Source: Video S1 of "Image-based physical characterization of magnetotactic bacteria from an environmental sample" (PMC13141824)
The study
The authors collect sediment and water from the Ogre River, Latvia, pull out magnetotactic bacteria (cells that make chains of magnetic nanoparticles) with magnets, and test automated image analysis for describing the cells in this mixed, uncultured sample. Some bacteria in it may not be magnetic.

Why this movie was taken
It supplies trajectories for calculating each cell's magnetic moment from the shape of its path when the field reverses. Unlabelled live cells are filmed by light microscopy with a 40x objective, in a single panel, while coils apply an alternating square-wave field of 0.255 mT. The sample is from the second expedition (October 2023), day 1. Blue dots and coloured lines are overlaid; the paper does not explain them, but they are probably software-detected cells and their reconstructed tracks, not fluorescence. Recordings in the study ran at 20 to 100 frames per second; the rate here, the field axis and the reversal period are not given. No clock or scale bar.

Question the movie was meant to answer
How do individual cells in the mixed sample move while the magnetic field alternates, and do they differ from one another?

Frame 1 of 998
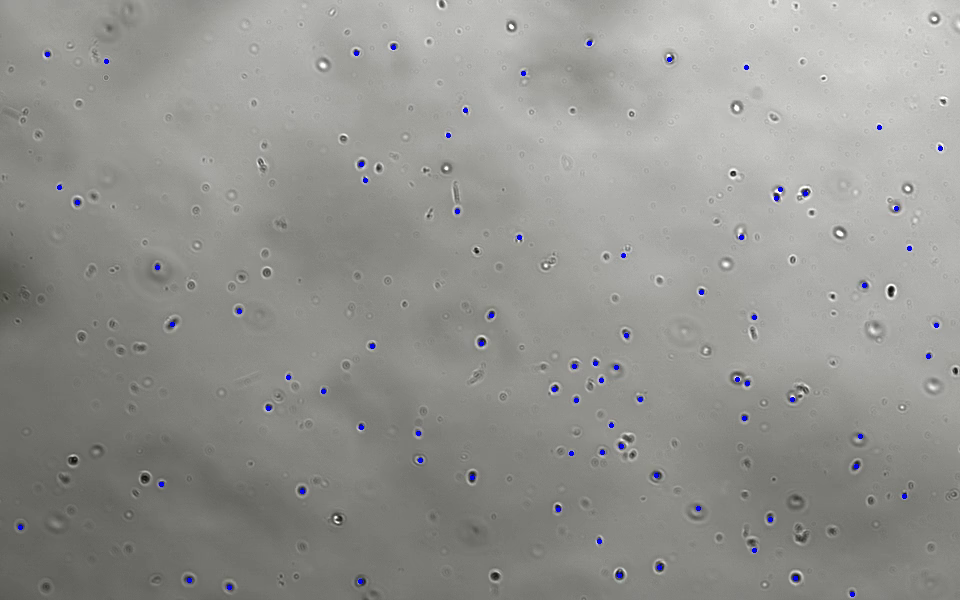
This is a mixed river-sediment community, enriched with magnets, in which each magnetotactic cell carries its own compass. In known species, membrane-bound crystals of magnetite or greigite, the magnetosomes, are held in chains by a cytoskeletal scaffold, so their moments add up. A uniform field turns such a cell but does not pull it along; flagella supply the thrust, and in sediments the combination is thought to guide cells along field lines toward low oxygen.

Reversing the field, here at roughly five times Earth's strength, should swing a swimming magnetic cell through a U-turn. A larger moment gives faster, tighter turns, while higher speed and rotational drag widen them and thermal motion blurs the alignment. A motile non-magnetic cell should ignore the reversal, and a dead magnetic cell should rotate without travelling.

At the outset the population already looks varied: most bodies are small and round to oval, probably many of them cocci, alongside a few rods and paired or clumped bodies. Differing sharpness and diffraction rings place them at several depths, so apparent size is unreliable. Detection dots mark only some bodies and no tracks exist yet. Magnetosomes are not resolved, so neither swimming, polarity nor magnetism can be assigned from this frame.

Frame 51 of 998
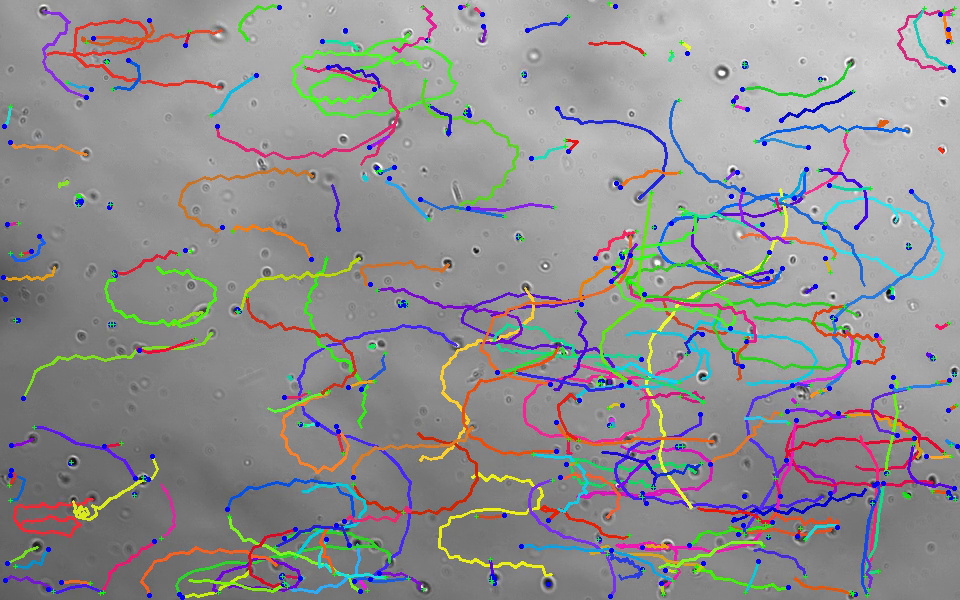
Many cells are behaving as swimming compasses: the flagella keep pushing while the field's torque repeatedly turns the body. Most of the early tracked swimmers travelled the same way along one axis, so they probably share a polarity. They then bent through a U-turn, swam back antiparallel and began turning again by about frame 34, leaving U-shaped, looped and serpentine paths. The field axis therefore probably lies along these straight runs.

The cells differ clearly. Some trace tight loops and others wide arcs, as expected if magnetic moment, speed and drag vary. Other detected bodies barely move and may be dead, stuck or non-motile. A few run across the shared axis and may be weakly magnetic or non-magnetic, although crossing cells could also exchange track identities. Near the lower left margin, one cell stopped progressing and circled in place, perhaps caught at a surface. The fine zigzag may be helical swimming, but localisation error could also produce it.

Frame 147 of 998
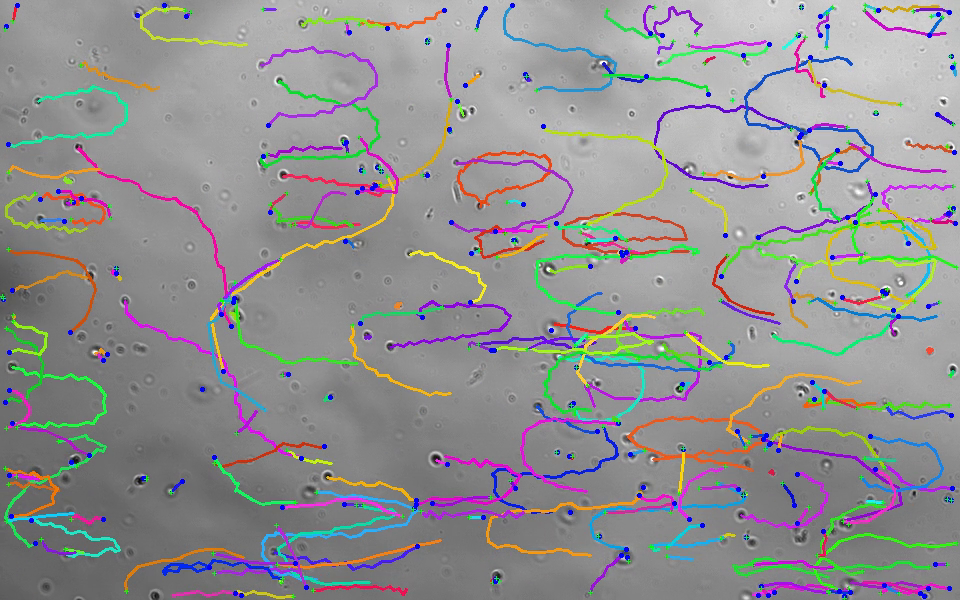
The swimmers keep answering each reversal, so their compass response is sustained. The straight runs still lie along one shared axis, and fresh U-shaped paths appear across the field, many in neighbouring cells bending the same way, as a common field signal would produce. Earlier tracks drop out because the display or tracking ends, not evidence that those cells stopped.

Successive turns now separate two behaviours. Some cells rotate in the same sense at each reversal and close a racetrack loop; others alternate sense and drift sideways in a serpentine. This fits the physics: a moment exactly opposed to the field feels no torque, so thermal motion or the wobble of swimming probably tips the cell to one side.

The cell that had been circling in place near the lower left margin broke free at about 51–53 and ran straight along the axis until about 60, in the direction the other swimmers took. It was therefore motile and probably only held briefly at a surface. Turn width still varies greatly. Near the centre, one path folds into narrow hairpins, implying a large moment or slow swimming, though flagellar reversal is possible. On the left, long oblique paths suggest weak alignment, or several cells' tracks joined where they cross. Some detected bodies hardly travel.

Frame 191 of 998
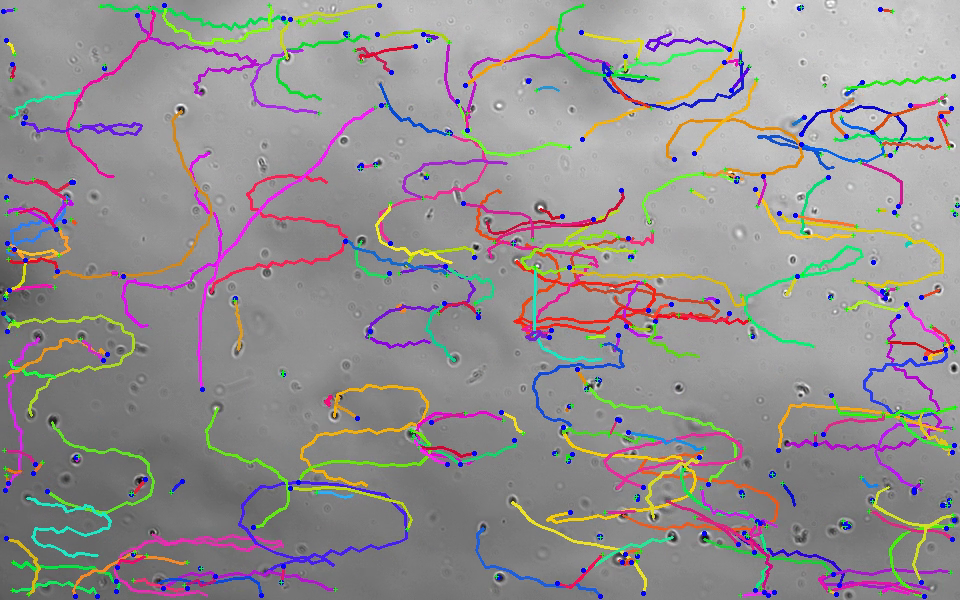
The swimmers obey one shared clock, while each cell "chooses" its own turning side. Near the centre, two cells running in the same direction around frame 169 both turn by about 176 and swim back, yet one swings clockwise and the other counterclockwise. The field sets when they turn, and small tilts from wobble or thermal motion probably set the side; in cultured Magnetospirillum each U-turn likewise goes randomly left or right (PMC3861366).

The clockwise cell turned near frames 154, 174 and 190 and almost closed a loop, although its path passes between several track identities. The population reaches mid-turn near 154 and 174, so the field flips about every 20 frames, probably a few frames before each mid-turn. Just above, another swimmer alternated sense and drifted sideways.

Not every mover is well steered. On the left, a smooth swimmer crossed the axis from about 149 to 177 at nearly twice the typical distance per frame, only leaning toward the direction the others took after 154. A blurred body leads this path throughout, so it is real swimming, probably with weak alignment. Other straight links across the axis, including one near the centre, are probably identity jumps. Near the centre, an elongated body neither travels nor visibly rotates, so it is stuck, non-magnetic or debris; a free dead magnetic cell should still turn.

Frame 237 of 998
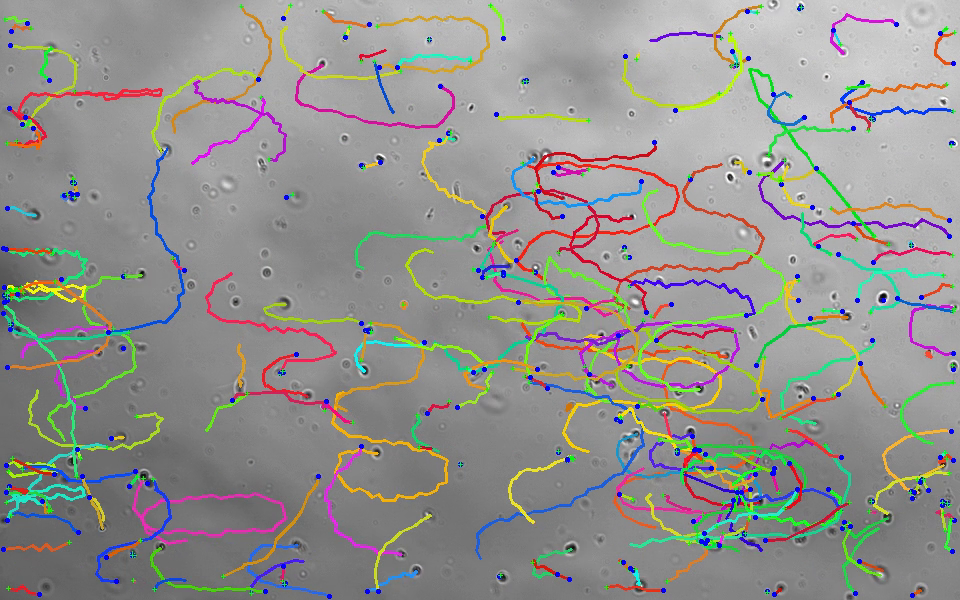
The magnetic swimmers kept turning on the common beat, while two bodies on the left side ignored it, giving the clearest sign yet that not every moving cell is steered. Near the lower left, one cell turned clockwise around frames 191, 211 and 231, almost closing a racetrack. Another above it turned first one way, then the other, and drifted sideways in a serpentine. Both fit a reversal about every 20 frames.

Farther left, a body crossed the shared axis from about frame 214 to 237 almost without bending, although a reversal fell in that span. Because a body seems to lie along the path at each step, this is probably a real non-magnetic or weakly magnetic swimmer, despite a change of track identity. An elongated body also crept steadily across the axis without rotating or turning back. A nearby body stayed put, which argues against simple bulk flow, though flow at another depth or slow settling remains possible.

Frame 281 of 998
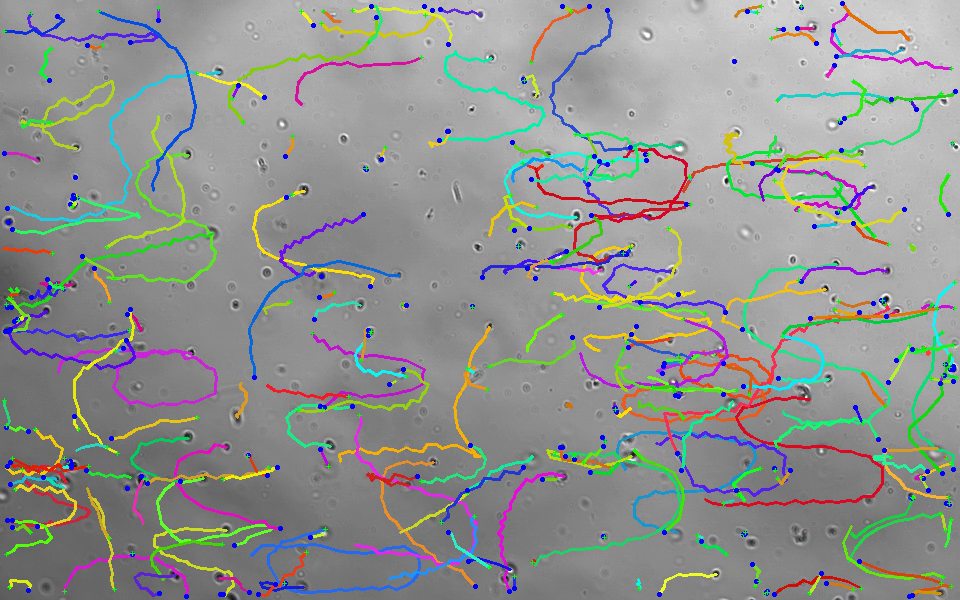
The cells' compass response is repeatable from one field cycle to the next. On the left, one swimmer turned clockwise around frame 252 and again near 270, and by 281 it was back on its outgoing run, closing a racetrack almost exactly. Its speed, drag and magnetic moment therefore probably held steady, and the timing continues the roughly 20-frame reversal. A cell just above it turned at nearly the same time, about 250, but counterclockwise.

Wide turners fill in the other end of the range. Around 259–281, several left-side cells swept through broad arcs, and at least one crossed the shared axis before bending onto it. This tempers my frame 51 reading: a short cross-axis run can simply be the middle of a wide U-turn. Nearer the upper left, a swimmer kept crossing the axis with only shallow bends between about 237 and 259, perhaps a weak moment, though joined identities are possible. The elongated body kept creeping without turning, so it still shows no magnetic response.

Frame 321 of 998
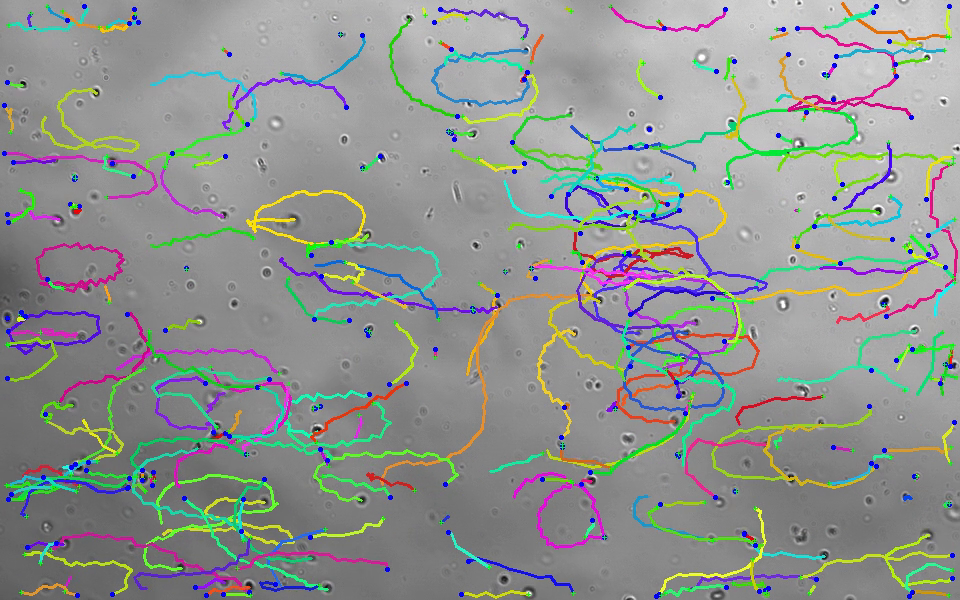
The cells are still U-turning on the shared beat, and closed loops now show how differently they divide each half-cycle between turning and running. Near the left margin, one swimmer ran out, swung counterclockwise around 291–298 and turned again about 20 frames later, closing its loop by 321. A left-of-centre cell looped clockwise, its path tightening inward.

In the lower centre, another cell instead traced an almost round clockwise circle in roughly 40 frames, about one full field cycle. Its turn probably occupies most of each half-cycle, as a smaller moment or greater rotational drag would cause. Hydrodynamic circling near a surface could look similar, but the match to the field period favours magnetic steering.

The left-margin swimmer's path has a coarse, repeated zigzag that smoother paths lack. That strengthens helical swimming, with the body wobbling under flagellar thrust, over localisation error alone. The elongated body left of centre still shows no U-turn, while crowded tracks at the lower left margin probably exchange identities.

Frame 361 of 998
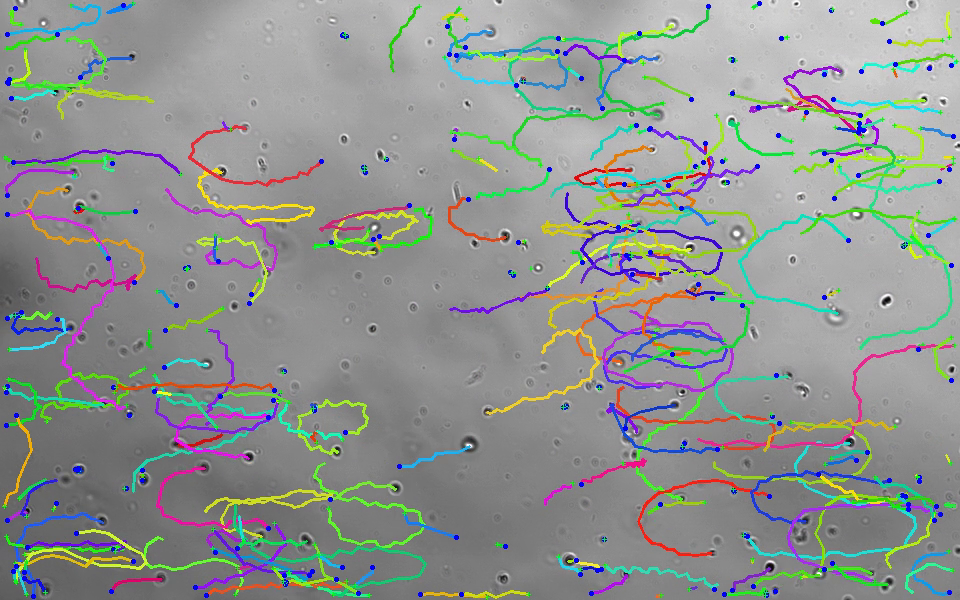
A swimmer's turning side is not a fixed trait, because a cell can switch from looping to drifting. The left-margin cell whose counterclockwise loop had just closed turns that way again near 334, then turns clockwise around 354, so its path opens into a serpentine. Its track changes identity at the first of these turns, with another swimmer passing nearby, but position and heading run on smoothly. Small tilts at each reversal, as guessed earlier, would explain the switch.

That passing swimmer bends on much broader arcs, clockwise around 334–341 and then counterclockwise around 350–358, ending well below where it began. Two cells meeting the same field pulses on the same beat thus trace very different turns, as a smaller moment, faster swimming or greater drag in the wide turner would cause. Lower on the left, two more cells turn around 354 to opposite sides, keeping the 20-frame rhythm. The elongated body is now too entangled with swimmers' tracks to follow confidently.

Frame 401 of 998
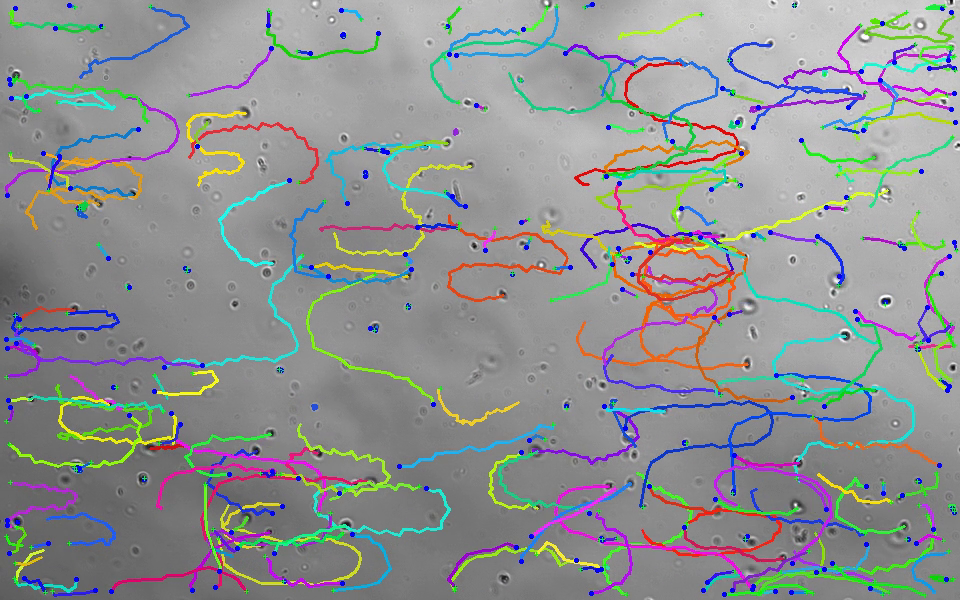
The cells still U-turn on the shared beat, with turns near frames 374 and 394, and two left-side swimmers show nearly mirror-image choices. The upper one, which had been looping clockwise, turned clockwise again around 374, then counterclockwise around 394. Below it, another turned counterclockwise near 374, then clockwise near 394. Both drifted across the axis toward each other, despite track identity changes along the way. Opposite turns on each beat support the idea that the field sets timing while small tilts set side.

Turn width again separates the cells. Near the left margin, one folded into a narrow hairpin around 374. In the sparsely populated centre, another ran obliquely for much of the half-cycle and came around only by about 394. Coming around so late points to a smaller magnetic moment or greater rotational drag, since speed widens an arc without lengthening the turn, although this path also joins two identities. The new straight cross-axis line at lower left is probably a tracking jump rather than swimming.

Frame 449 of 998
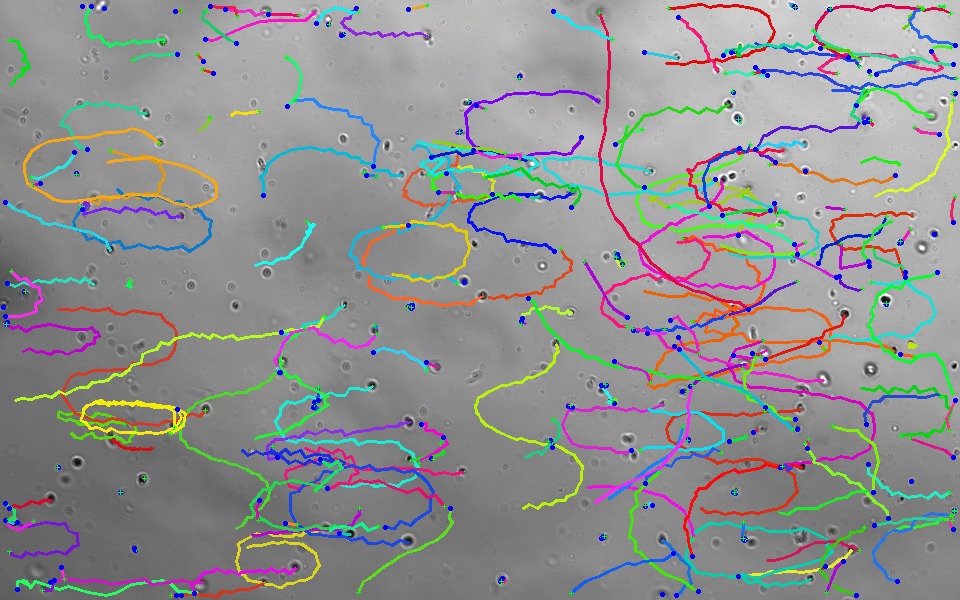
Not every swimmer in this mixed sample is steered: on the left, one cell ran obliquely from about frame 405 to 449 with only shallow bends. The shared beats fell near 414 and 434, and its neighbours obeyed both. A body leads the path, so this is real swimming, and it is stronger evidence than the earlier crossing cells because the cell travelled largely along the field axis through two reversals. It probably has no magnetosome chain or a very weak one.

A second candidate, above centre, swam across the axis from about 433 to 449 on a smooth arc without the coarse zigzag. It covered about 1.7 times the typical distance per frame and changed heading by only about 45 degrees at the 434 beat, when its neighbours made full turns. It is probably a different, faster and weakly steered kind of cell.

The steered cells kept choosing sides. One on the left turned clockwise near 414, then counterclockwise near 434; another to its right did the opposite, apparently continuing across a change of identity. Their serpentines therefore drifted in opposite directions, while a cell between them retraced a compact racetrack.

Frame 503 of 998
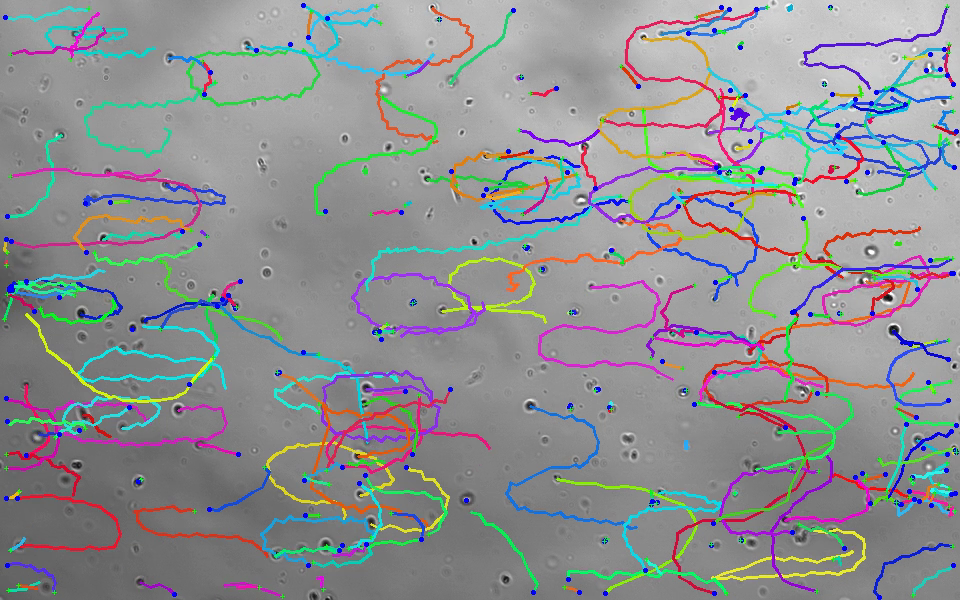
The steered cells keep the beat, turning near 454, 474 and 494. On the left, one turns counterclockwise at all three, tracing stacked racetrack laps. In the upper left, another turns counterclockwise near 474 and 494, while a lower-left cell turns clockwise near 474. Shared timing with individual turning sides still fits a field-set beat and small random tilts.

The swimmer that ignored reversals before 449 now looks still more convincing. It bends across the axis around 453–461 but does not turn back, then runs on in its original direction until about 489, although nearby steered cells swam the opposite way between about 454 and 474. Opposite polarity could explain that heading, but not passing four successive beats without a U-turn, so it probably has little or no magnetic moment, provided its changing track identities follow one cell.

Near the left margin, another cell spends roughly 475–494 on one broad arc, as a weak moment or greater drag would produce. The second, faster candidate left the field of view by about 453, so its later response is unknown.

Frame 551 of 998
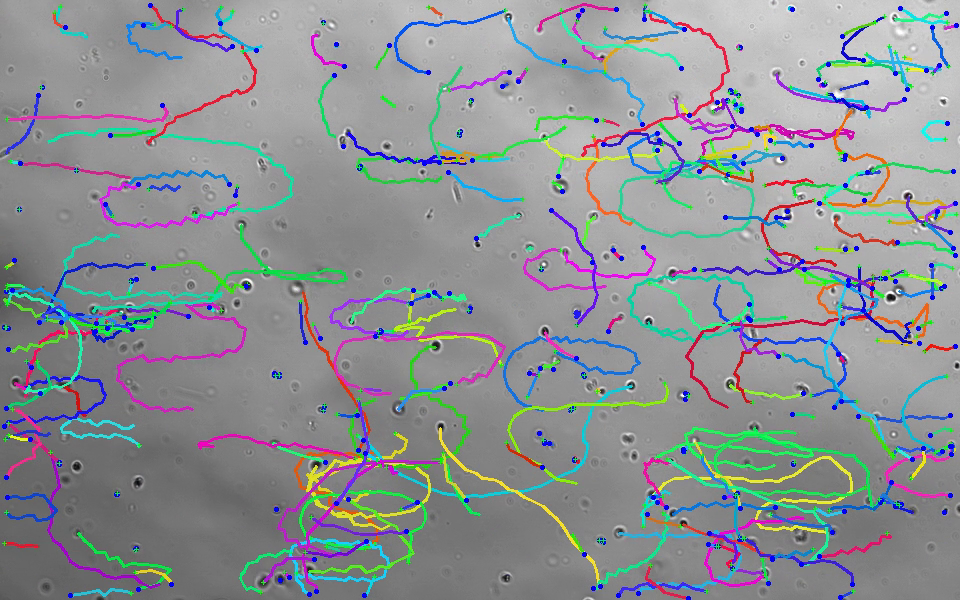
The steered cells still answer each reversal, with turns around 514 and 534 continuing the 20-frame beat. On the left, one swimmer turned clockwise near 511–519, ran back, then turned counterclockwise near 535–543, so it drifted sideways as a serpentine. At that second beat a cell below it swept a broad clockwise arc, again suggesting that the field sets timing and chance tilts set side.

Just above, another cell folded into a very narrow hairpin around 530–535, as a large moment, slow swimming or low drag would produce. It was already veering across the axis again by 551.

Left of centre, an out-of-focus cell swam across the axis through the latter part of the interval on a smooth, shallowly bent path, while nearby bodies stayed put. Bulk flow is therefore unlikely, and it may be another weakly magnetic or non-magnetic swimmer. However, this could still be part of a wide turn, so its response to the next reversal matters.

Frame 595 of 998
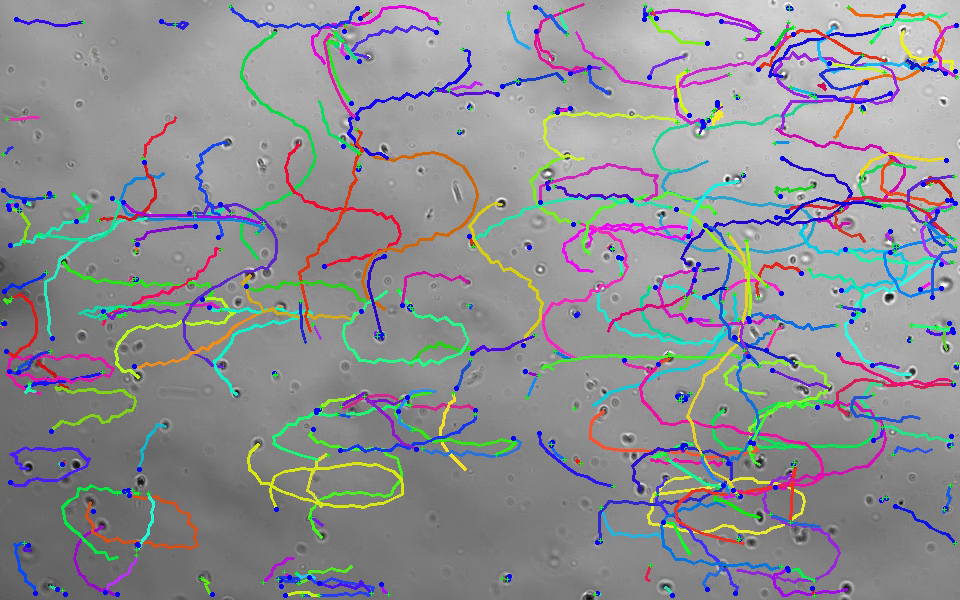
Steering in this community looks graded rather than all-or-none. The out-of-focus cell left of centre, whose response was open at 551, kept crossing the field axis through the reversals near 554 and 574 without a U-turn. Yet its heading tipped first to one side of the axis, then apparently to the other after 574, although its track identity changes in the upper part. A swimmer above and to its left meandered similarly, bending near 554, 574 and again by 595. Bends on the beat suggest the field does turn these cells, but too little per half-cycle to align them. I would therefore favour weakly magnetic over non-magnetic for the first, or high rotational drag. Its distance per frame was ordinary, so it is not an unusually fast swimmer.

At lower left, one strongly turning cell apparently swung clockwise around 558, 577 and 594, nearly closing a loop across an identity change. Above it, two cells running the same way turned to opposite sides around 588–595, again fitting shared timing with individual turning sides.

